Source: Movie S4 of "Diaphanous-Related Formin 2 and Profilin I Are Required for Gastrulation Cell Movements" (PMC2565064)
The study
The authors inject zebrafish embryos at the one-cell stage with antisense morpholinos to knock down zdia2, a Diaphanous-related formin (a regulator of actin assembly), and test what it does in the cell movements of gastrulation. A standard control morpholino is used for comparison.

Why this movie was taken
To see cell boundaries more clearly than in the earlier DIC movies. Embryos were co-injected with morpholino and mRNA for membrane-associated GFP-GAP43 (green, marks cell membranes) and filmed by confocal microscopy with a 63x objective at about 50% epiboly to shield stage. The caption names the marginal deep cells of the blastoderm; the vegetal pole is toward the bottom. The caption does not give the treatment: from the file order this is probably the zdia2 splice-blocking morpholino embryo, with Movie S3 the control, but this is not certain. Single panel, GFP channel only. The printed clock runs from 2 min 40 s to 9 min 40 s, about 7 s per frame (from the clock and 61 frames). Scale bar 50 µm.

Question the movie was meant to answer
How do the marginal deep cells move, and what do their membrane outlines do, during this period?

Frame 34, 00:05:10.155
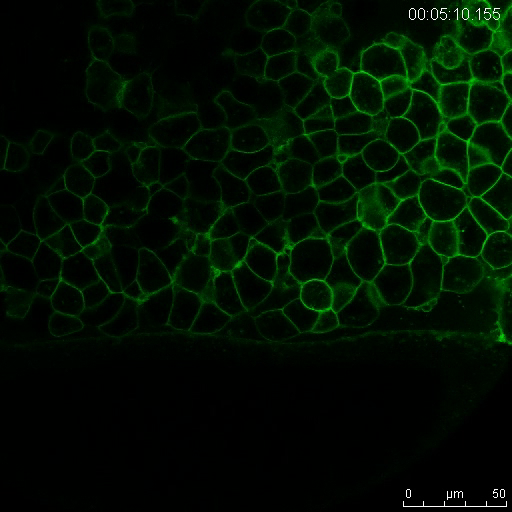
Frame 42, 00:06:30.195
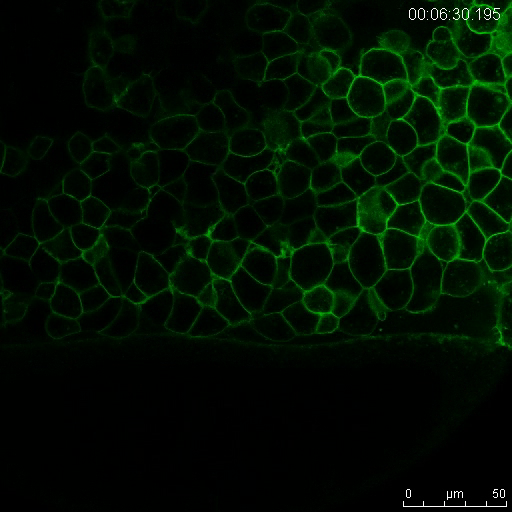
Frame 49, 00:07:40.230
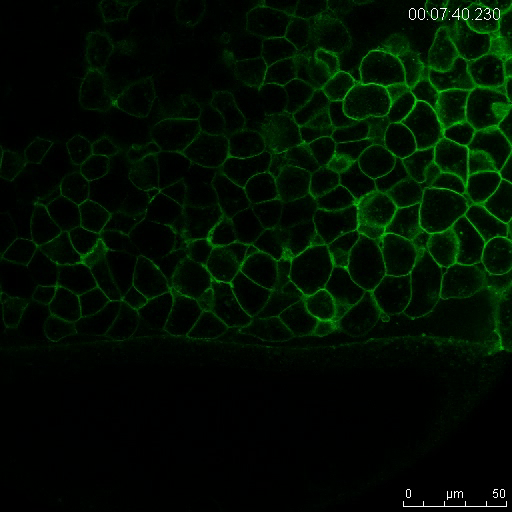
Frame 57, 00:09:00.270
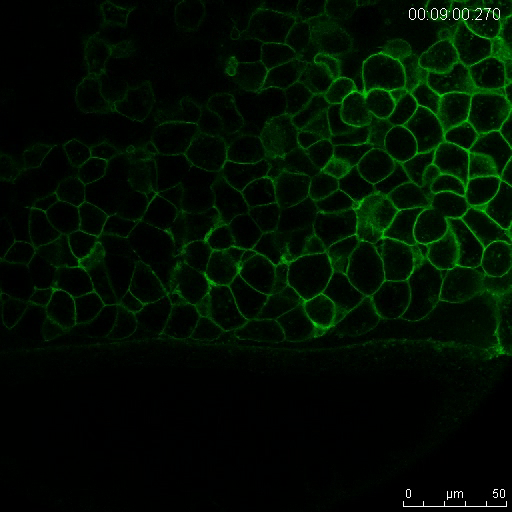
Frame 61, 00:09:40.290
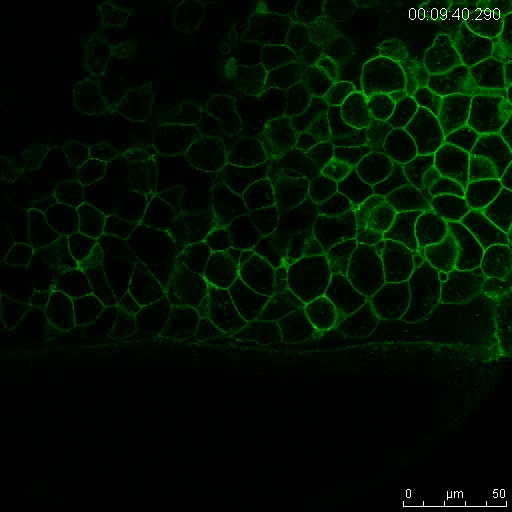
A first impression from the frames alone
A small profile appears at a vertex and widens into a new cell outline: possible radial intercalation caught live. At about 5:00 a tiny triangular ring sits at a junction between cells. By 5:40 it is a hazy wedge, by 7:40 a small outlined profile, and by 9:00-9:40 an angular cell-like profile with bright internal signal, wedged between neighbours that are themselves not dividing (seen). Deep cells intercalating radially between layers are a known driver of epiboly, and a cell entering the section tip-first would pass through this sequence (established knowledge plus inference). The notes do not describe it. It is the most direct sign here of exchange between layers, the kind of movement a formin knockdown might affect. The alternatives are a slow focal shift, a bleb or cell process filling an intercellular gap, or a small daughter. Most of the growth comes before the late focus change suspected at about 9:40, but focus drift is not excluded.

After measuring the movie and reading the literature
A new cell outline opens between neighbours
In one fish embryo filmed at a single depth, one new cell outline opens at a junction between cells and widens over about five minutes, which may be a cell moving in from another level or may only be the tissue shifting slightly through the plane of view.

The deciding test, a z-stack with a nuclear label, does not exist for this movie, and one of two drift tests came out partly against the idea. The claim kept is therefore narrow: one new cell-like profile opens in one embryo, and its cause is unsettled.

A zebrafish gastrula at this stage is several deep cells thick, and cells trade places between levels, so one optical section should sometimes show a new outline opening. The event is seen clearly. The vertex has no profile until frame 30; a hollow ring about 4 um wide is present at 33-37, a featureless bright wedge at 38-46, and then a rim with a dimmer centre; by frame 61 it is a closed angular profile. Area rises from 12-15 to 91 um2 in 280 s. Haze followed by an open lumen fits a rounded cell cap crossing the section; that is inference from geometry.

Did the cell move, or the plane? For a local movement, 15 cleanly tracked neighbours show no common trend: four grew, six shrank, five held, median ratio 1.00 (0.86-1.02), and one nearby hazy cap became hazier. Against it, four of the five other hazy profiles I followed lost haze as this one did, and a second small profile opened over the same frames. The sheet also glides about 6 um during the event, which on a curved embryo could supply roughly the 2 um of depth required. I put local entry at 50% and shared shift at 38%. A bleb is unlikely for the whole event because nothing retracts, though the first ring could be a process tip or a fluid gap.

Nothing ties the event to the knockdown. The presumed control movie S3 shows one disc gaining an outline, but without the ring and without a drift control. Fig. S3 E-F appear to show this embryo, labelled zdia2 morphant.

The passages read use this movie only for migration and front-edge blebs. Bensch 2013 already tracked frequent, unbiased upward and downward exchange of deep cells in three dimensions. What remains new is at most one possible example in a zdia2 morphant. Direction, nucleus, permanence and mechanism are untested. To claim that layer exchange survives low blebbing would need z-stacks and counts in several confirmed morphants and controls.

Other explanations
1) Gliding of curved tissue through a fixed plane, or slow focus drift, about 38%. For: the sheet glides about 13 px (6 um) vegetally over frames 33-61, which on a slope of about 20 degrees would give roughly 2 um of depth (inference), close to the 2-3 um needed; 4 of 5 other hazy profiles change in the same sense. Against: cap C goes the other way; 15 neighbours have no net area trend; no jump at frame 33.
2) Neighbour rearrangement after division uncovering a stationary cell, about 7%. For: A lies beside the lower daughter of an earlier division, and profile D appears at that division's cytokinesis. Against: A starts about 3 min after cytokinesis and the daughter's profile stays 204-217 um2.
3) Bleb or process for the whole event, about 4%. Against: no retraction in 280 s. The ring at 33-37 alone may be a process tip or a fluid gap; the movie cannot separate these.
4) Small daughter cell, or compression artefact, about 1% together: no furrow joins it to a neighbour, and it changes smoothly for 29 frames.

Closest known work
Nearest: PMC3744077 (Bensch 2013, opened in passages). 3D nuclear tracking in wild-type and MZspg zebrafish, sphere to 50% epiboly: first events 28% upward, 31% downward, 41% lateral in wild type, without directional bias. Same: deep cells exchanging levels in this organism at about this stage. Differs: 3D nuclei and thousands of tracked cells, not one membrane profile in one plane, and no formin knockdown. Left as new: only a possible single example in a zdia2 morphant.
PMC4865533 (Szabo 2016, opened in passages): Xenopus deep-cell radial intercalation with protrusions biased to the superficial layer; another animal.
PMC5364273 and PMC3008747: search openings only, not opened.

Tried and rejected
Focus jump at frame 33 or 61: not seen.
Automatic count of entries and exits: abandoned because watershed swaps and divisions give false ones. Inspecting five candidates: two apparent exits were tiny gaps or vertices, one entry (81) is a plausible second opening, two entries (60, 80) are small vertex gaps.
Area balance: five touching neighbours changed from 874 to 858 um2 in total while A gained about 79; it neither supports nor excludes local entry.
Control against morphant rates: not attempted, one embryo each and different brightness. My first claim that nearby caps argue simply against drift is withdrawn: 1 of 5 does, 4 of 5 do not.

